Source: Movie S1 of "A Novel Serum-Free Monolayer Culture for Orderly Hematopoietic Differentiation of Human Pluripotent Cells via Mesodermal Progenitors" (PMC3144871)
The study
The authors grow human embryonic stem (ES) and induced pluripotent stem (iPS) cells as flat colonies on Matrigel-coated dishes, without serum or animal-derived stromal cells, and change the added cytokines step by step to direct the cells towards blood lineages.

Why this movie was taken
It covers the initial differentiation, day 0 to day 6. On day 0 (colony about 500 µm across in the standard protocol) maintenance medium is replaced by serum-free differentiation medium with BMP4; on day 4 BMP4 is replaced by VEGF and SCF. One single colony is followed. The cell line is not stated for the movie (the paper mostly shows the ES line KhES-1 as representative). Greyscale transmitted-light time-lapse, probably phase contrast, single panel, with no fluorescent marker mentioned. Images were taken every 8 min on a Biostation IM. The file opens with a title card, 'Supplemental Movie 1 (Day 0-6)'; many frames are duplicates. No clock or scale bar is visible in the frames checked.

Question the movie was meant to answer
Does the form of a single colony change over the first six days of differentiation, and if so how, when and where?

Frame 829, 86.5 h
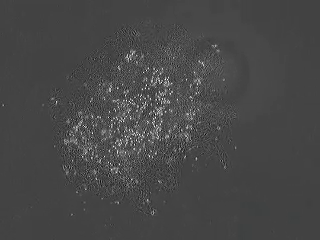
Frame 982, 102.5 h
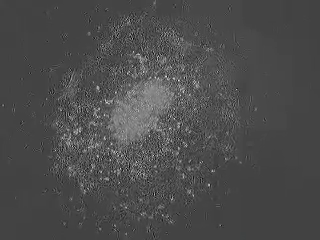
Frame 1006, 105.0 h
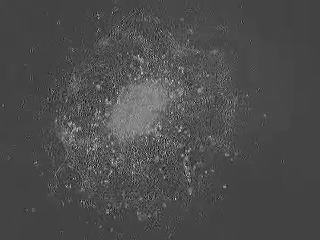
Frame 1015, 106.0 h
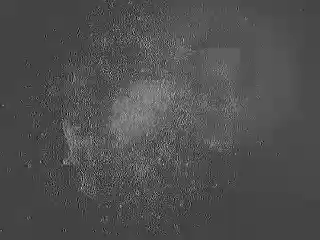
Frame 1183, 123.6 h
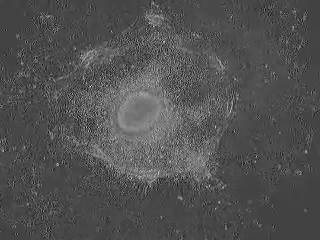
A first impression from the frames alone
Central condensation and peripheral scattering begin almost together, before the probable switch to VEGF/SCF. Seen: smooth dense patches appear at the centre from about 94 h and join into one mass, while single cells appear beyond the margin from about 97 h. Both precede the wash-like event near 106 h. Known: in other work BMP4 induces mesoderm with epithelial-to-mesenchymal transition, and cell position in a colony alters the response. Inference: one colony may split into a cohesive core and a migratory rim, either as two readouts of one signalling gradient or because core contraction loosens the rim. The joint timing is the unusual part; fate is unmarked.

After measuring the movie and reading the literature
Stem-cell colony's centre thickens as its edge scatters
In the one human stem-cell colony filmed, the centre began to thicken about 16 hours before the edge sped up and shed cells, but the centre's faster phase and the edge's speed-up came within a few hours of each other, before the probable day-4 change of growth factors.

What cannot be tested comes first: this is one colony (1 of 1), with no fate marker, no depth, no BMP4-free control and no second movie of the same stage. Cause and mechanism are therefore open.

The first reader saw a dense centre and a scattering rim arise almost together before a wash. The forms and their order relative to the wash are there. 'Together' needs narrowing.

Five flash or refocus events divide the film into 180, 360, 360 and 360 frames. At 8 minutes per image this is 24, 48, 48 and 48 hours, which fits the protocol if day 0 is frame 292 and the VEGF/SCF switch frame 1012. This is inferred; Movie S2's events do not fit its stated feeding interval.

The centre brightens in two phases. The first starts at 60-64 hours in 45 of 45 fits, the second at 77-82 hours in 44 of 45; these fits share pixels, and an annulus further out lacks the pattern. Inward motion appears from about frame 740. Smooth patches become visible at about frame 889-898 and join by 934. The rim's radial speed rises from 0.60 to 1.49 pixels per hour, breaking at about 80 hours. Three of four sectors cross the old margin within 12 frames, the bottom some 3-5 hours earlier. So the core leads by about 16 hours, and what coincides is its faster phase and the rim's acceleration.

Several measurements weaken a tight coincidence. The steepest core slope comes later, at 82-87 hours; two-hinge fits of the area curve allow a small earlier rise at 73-76 hours. Steps every 150 frames, probably codec key frames, include one at frame 901, and object counts jump at 751. With frames 870-910 left out, the rim still breaks at 881-890 and steepens 2.5-3.9-fold. I trust the coincidence to a few hours only.

The likeliest reading is ordinary: mesoderm induction loosens the rim while the crowded centre piles up. The paper already reports margin loosening during the BMP4 step and a stratified plateau in days 4 to 6, both citing this movie; all six figures were opened, and only Figure 1c shows this stage. What is left is that this colony's centre started before the switch, and the measured timing. Contraction pulling the rim loose is untested, and related work finds contractility opposing mesoderm EMT. Edge migration around an epithelial centre is known. Timing many colonies, some without BMP4 and some kept in it past day 4, would decide.

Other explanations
1) Two independent processes, crowding in the centre and EMT at the rim, coinciding by chance (about 18%). For: separate starts, 16 h apart; a single colony cannot exclude chance. Against: second core hinge and rim break lie within about 3 h in 44 of 45 (non-independent) fits.
2) Core contraction mechanically loosens the rim (about 12%). For: core brightening and inward motion come first. Against: speeds are small, the r 60-80 px zone shows little net motion, no force was measured, and published work finds contractility suppresses mesoderm EMT. Order does not show cause.
3) Loose rounded or dying cells rather than tissue thickening (about 3% for the final core; a likely contributor to the early phase). For: such cells gather centrally and wash off at frame 652. Against: the core stays after frame 1012.
4) Codec, focus or exposure artefact (about 1% for the events; it can shift onset by hours). A step lies at frame 901, but slopes differ threefold with 870-910 omitted.
5) Cells arriving from neighbours (about 1% for the main rim effect). Texture mostly moves outward from the margin; but at the top, signal at 45-60 px (964-976) precedes 35-45 px (997-1000), so a few may come from outside. Cells were not traced individually.

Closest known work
Nearest: PMC3144871 (source, opened). Same movie; both halves described; left as new is only that the centre starts before the switch in this colony and the measured timing. PMC10064534 (opened, passages): iPS colony released from a ring; edge cells migrate away while the centre stays epithelial, linked to actomyosin and EMT; trigger is barrier removal, no timed central condensation in the passages read. PMC13108843 (opened, passages): WNT activation gives edge retraction, thicker epithelium, Brachyury first at edges, EMT at about 50-52 h; contractility suppresses mesoderm and EMT; different inducer. PMC6130871 (opened, passages): iPS-derived mesendoderm migrates faster; single-cell cultures, no core/rim. PMC8616232 (opened, passages): 2D against 3D hematopoietic differentiation; no such timing found. PMC3567433 (opened, word search): BMP induces BRA+ mesoderm; no matching dynamics found. PMC7728446 (abstract only): radial fates in BMP4 micropatterns.

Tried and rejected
Raw low-pass brightness as core measure: inflated by loose bright cells. Detached-object counts for dating onset: step at frame 751. Dust sharpness as focus control: flattened by compression. Background-pixel test for key frames: uninformative. Movie S2 feeding as second clock: no 5-day match. 'Both begin together': rejected for the starts, kept only for the accelerations. Core causing rim, from order alone: not accepted.

